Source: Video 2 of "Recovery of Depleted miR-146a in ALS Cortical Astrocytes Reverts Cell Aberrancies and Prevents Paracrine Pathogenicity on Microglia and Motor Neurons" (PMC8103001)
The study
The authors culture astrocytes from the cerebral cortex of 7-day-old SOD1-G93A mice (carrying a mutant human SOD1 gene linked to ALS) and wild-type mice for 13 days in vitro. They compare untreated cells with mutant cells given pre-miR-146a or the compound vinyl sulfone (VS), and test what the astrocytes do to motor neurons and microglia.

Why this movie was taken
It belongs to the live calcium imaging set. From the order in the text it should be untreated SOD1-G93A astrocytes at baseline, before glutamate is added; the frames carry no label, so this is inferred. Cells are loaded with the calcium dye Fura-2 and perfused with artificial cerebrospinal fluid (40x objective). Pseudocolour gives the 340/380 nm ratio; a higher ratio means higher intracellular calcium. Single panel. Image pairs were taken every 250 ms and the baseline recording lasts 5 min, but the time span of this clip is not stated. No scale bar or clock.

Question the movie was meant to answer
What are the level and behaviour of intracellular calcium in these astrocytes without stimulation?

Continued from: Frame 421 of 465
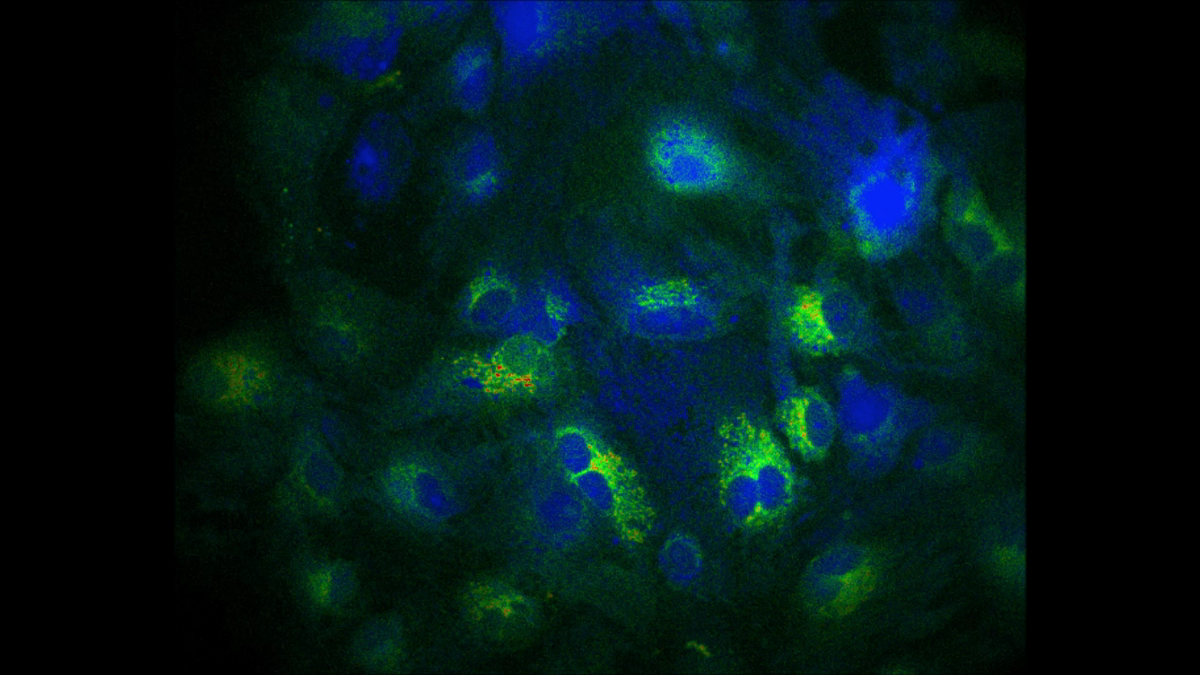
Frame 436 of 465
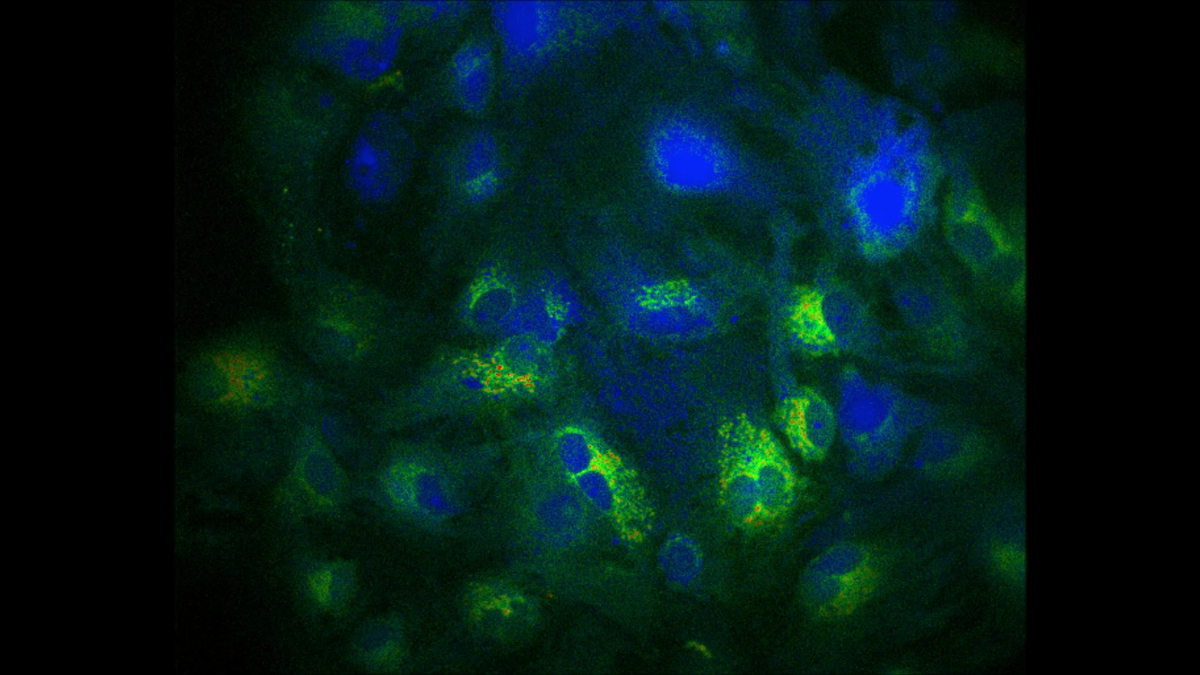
The compact large astrocyte ends its fifth transient, with soma and nucleus back at a low Fura-2 ratio and only a faint perinuclear rim by frame 436. As after its second, third and fourth events, it has cleared by the image after it was seen high, so prompt shut-off and pumping is usual in this cell. The farther astrocyte's nucleus falls again as another cycle ends, and an astrocyte near the lower edge also returns its nucleus to rest.

The round binucleate astrocyte fires again: both nuclei rise together, and very high spots reappear at one pole, as at frame 256, perhaps where organelles load calcium or release is strongest. The adjacent small process-bearing cell is also rising in nucleus and process shaft. Its nucleus was already slightly up at frames 406 and 421, when both nuclei of the binucleate cell were low, so it probably began first; if gap-junction or ATP input links them, the small cell is the likelier source.

The lacy cell remains slightly raised at one pole with a low nucleus, so that signal has not spread cell-wide; it may be subthreshold release or simply a higher local resting ratio.

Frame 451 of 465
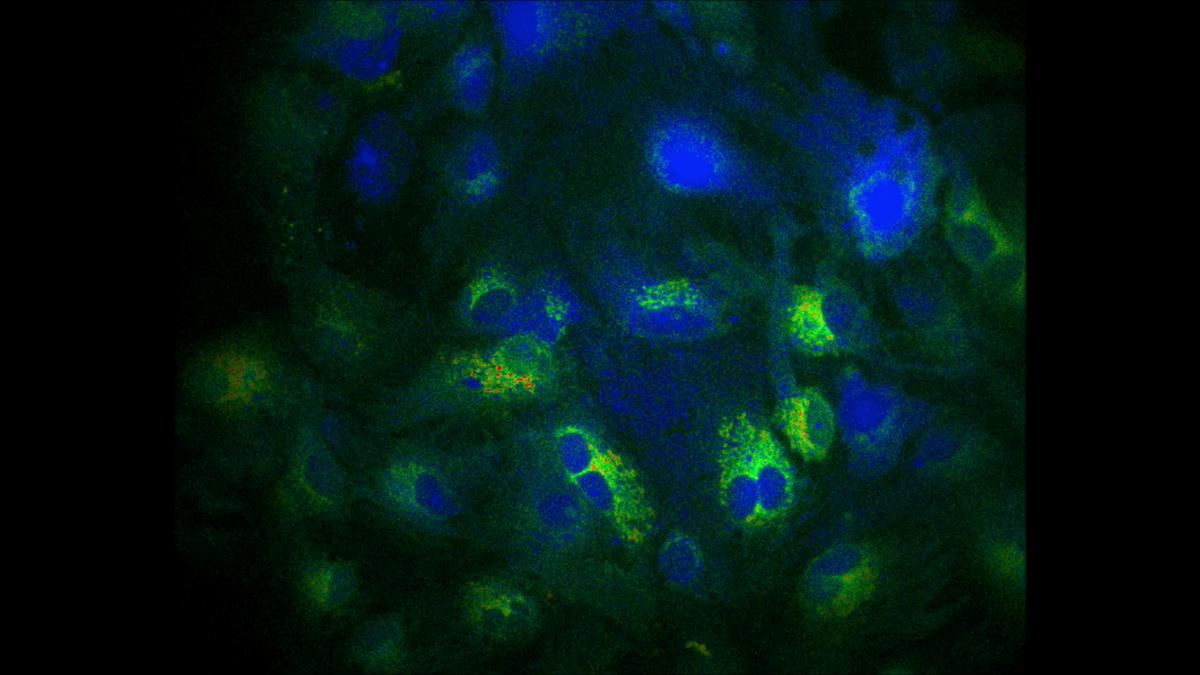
The round binucleate astrocyte ends its spontaneous calcium transient: both nuclei still have a raised Fura-2 ratio at frame 441 but are low by 451. Its granular patch persists while the very high spots at one pole are largely lost, so they again accompany the transient rather than mark a permanent load. Release or entry probably shut off, letting SERCA and plasma-membrane pumps clear the cytosol.

The adjacent small process-bearing cell does not recover with it; its nucleus keeps climbing, as it has since about frame 406. This slow build-up over several images is unlike its abrupt event at frame 61, and it outlasts the binucleate cell's signal at both ends, so that signal neither started nor maintains it. Its own slow release or calcium entry probably does.

The farther astrocyte with the very high patch raises its nucleus again, starting another cycle. The compact and central cells stay at rest, and the lacy cell is back to its usual resting rim, so its one-sided rise faded without reaching the nucleus.

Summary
These cultured cortical astrocytes, presumably untreated SOD1-G93A cells, fire spontaneous calcium transients on an uneven resting pattern. IP3-receptor release probably starts them, with possible calcium entry, before SERCA and plasma-membrane pumps clear the cytosol. The compact large astrocyte fired first (frame 16); its nucleus was nearly recovered by frame 181 and fully by 211. It fired again at frames 241, 286, 346 and 421, each time falling by the next image. The lacy large cell fired at frames 91, 241 and 376. The patch-bearing cell beside the long process fired at 61, 136, 211 and 391. The astrocyte with the very high patch cycled repeatedly at uneven intervals, its nucleus moderately raised at frame 1, lowest at 301 and raised at 451. Neighbours sometimes fired close together, as at frame 61, but quiet cells often lay between responders and no field-wide wave appeared. Granular perinuclear patches persisted throughout. The clip holds only 31 distinct images, each shown for 15 frames, so briefer events may be missed and onset order within one interval is unresolved. If they span the 5-min baseline they are about 10 s apart, but this is not stated.

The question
The movie answers this partly. Behaviour is clear: without visible stimulation, many cells produce asynchronous, repeated, mostly reversible calcium transients (frames 16, 61, 91, 136, 241, 286, 376, 421). Resting level is only relative and differs between cells: several stay low between events, others carry high perinuclear patches. The similar patterns at frames 1, 301 and 451 show no sustained population-wide drift; small ratio shifts shared by the whole field from image to image are probably instrumental. The ratio is not calibrated, and organelle or compartmentalised dye may inflate the patches, so absolute cytosolic calcium cannot be given. A companion movie shows this same field, which fits a before-and-after pair, and other fields recorded for the study are much quieter, but their treatments are not labelled. The movie therefore cannot say whether mutant SOD1 changes level or activity. In other work, SOD1-G93A astrocytes from spinal cord had less SERCA, more store-operated entry and lower resting cytosolic calcium than SOD1-WT controls [PMC6829245]; cortical cells may differ.

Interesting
1. The compact cell's first transient lasted about 165-195 frames, with a small second rise at 151-166, but later ones fell by the next image. Duration is therefore not a fixed property of this cell. Clearance may have sped up, or release or entry may have ended sooner. I am confident of the difference, not its cause. Test with timed traces, calcium-free solution, and IP3-receptor or SERCA inhibitors.

2. Perinuclear patches keep a high ratio beside low nuclei between transients in most patch-bearing cells (frames 1, 301, 451). They could be Fura-2 in ER, mitochondria or lysosomes, or autofluorescence. Persistence is clear; identity is not. Test with unloaded cells, organelle markers, mild digitonin to remove cytosolic dye, and a dextran-bound dye.

3. The lacy cell rose at one pole at frame 361, then soma-wide with its nucleus raised at 376; at 241 its nucleus stayed low. A favoured release site and event strength may set nuclear spread, which could affect calcium-dependent transcription. I am moderately confident of the pattern. Test with faster confocal imaging, local IP3 uncaging and a nuclear calcium sensor.

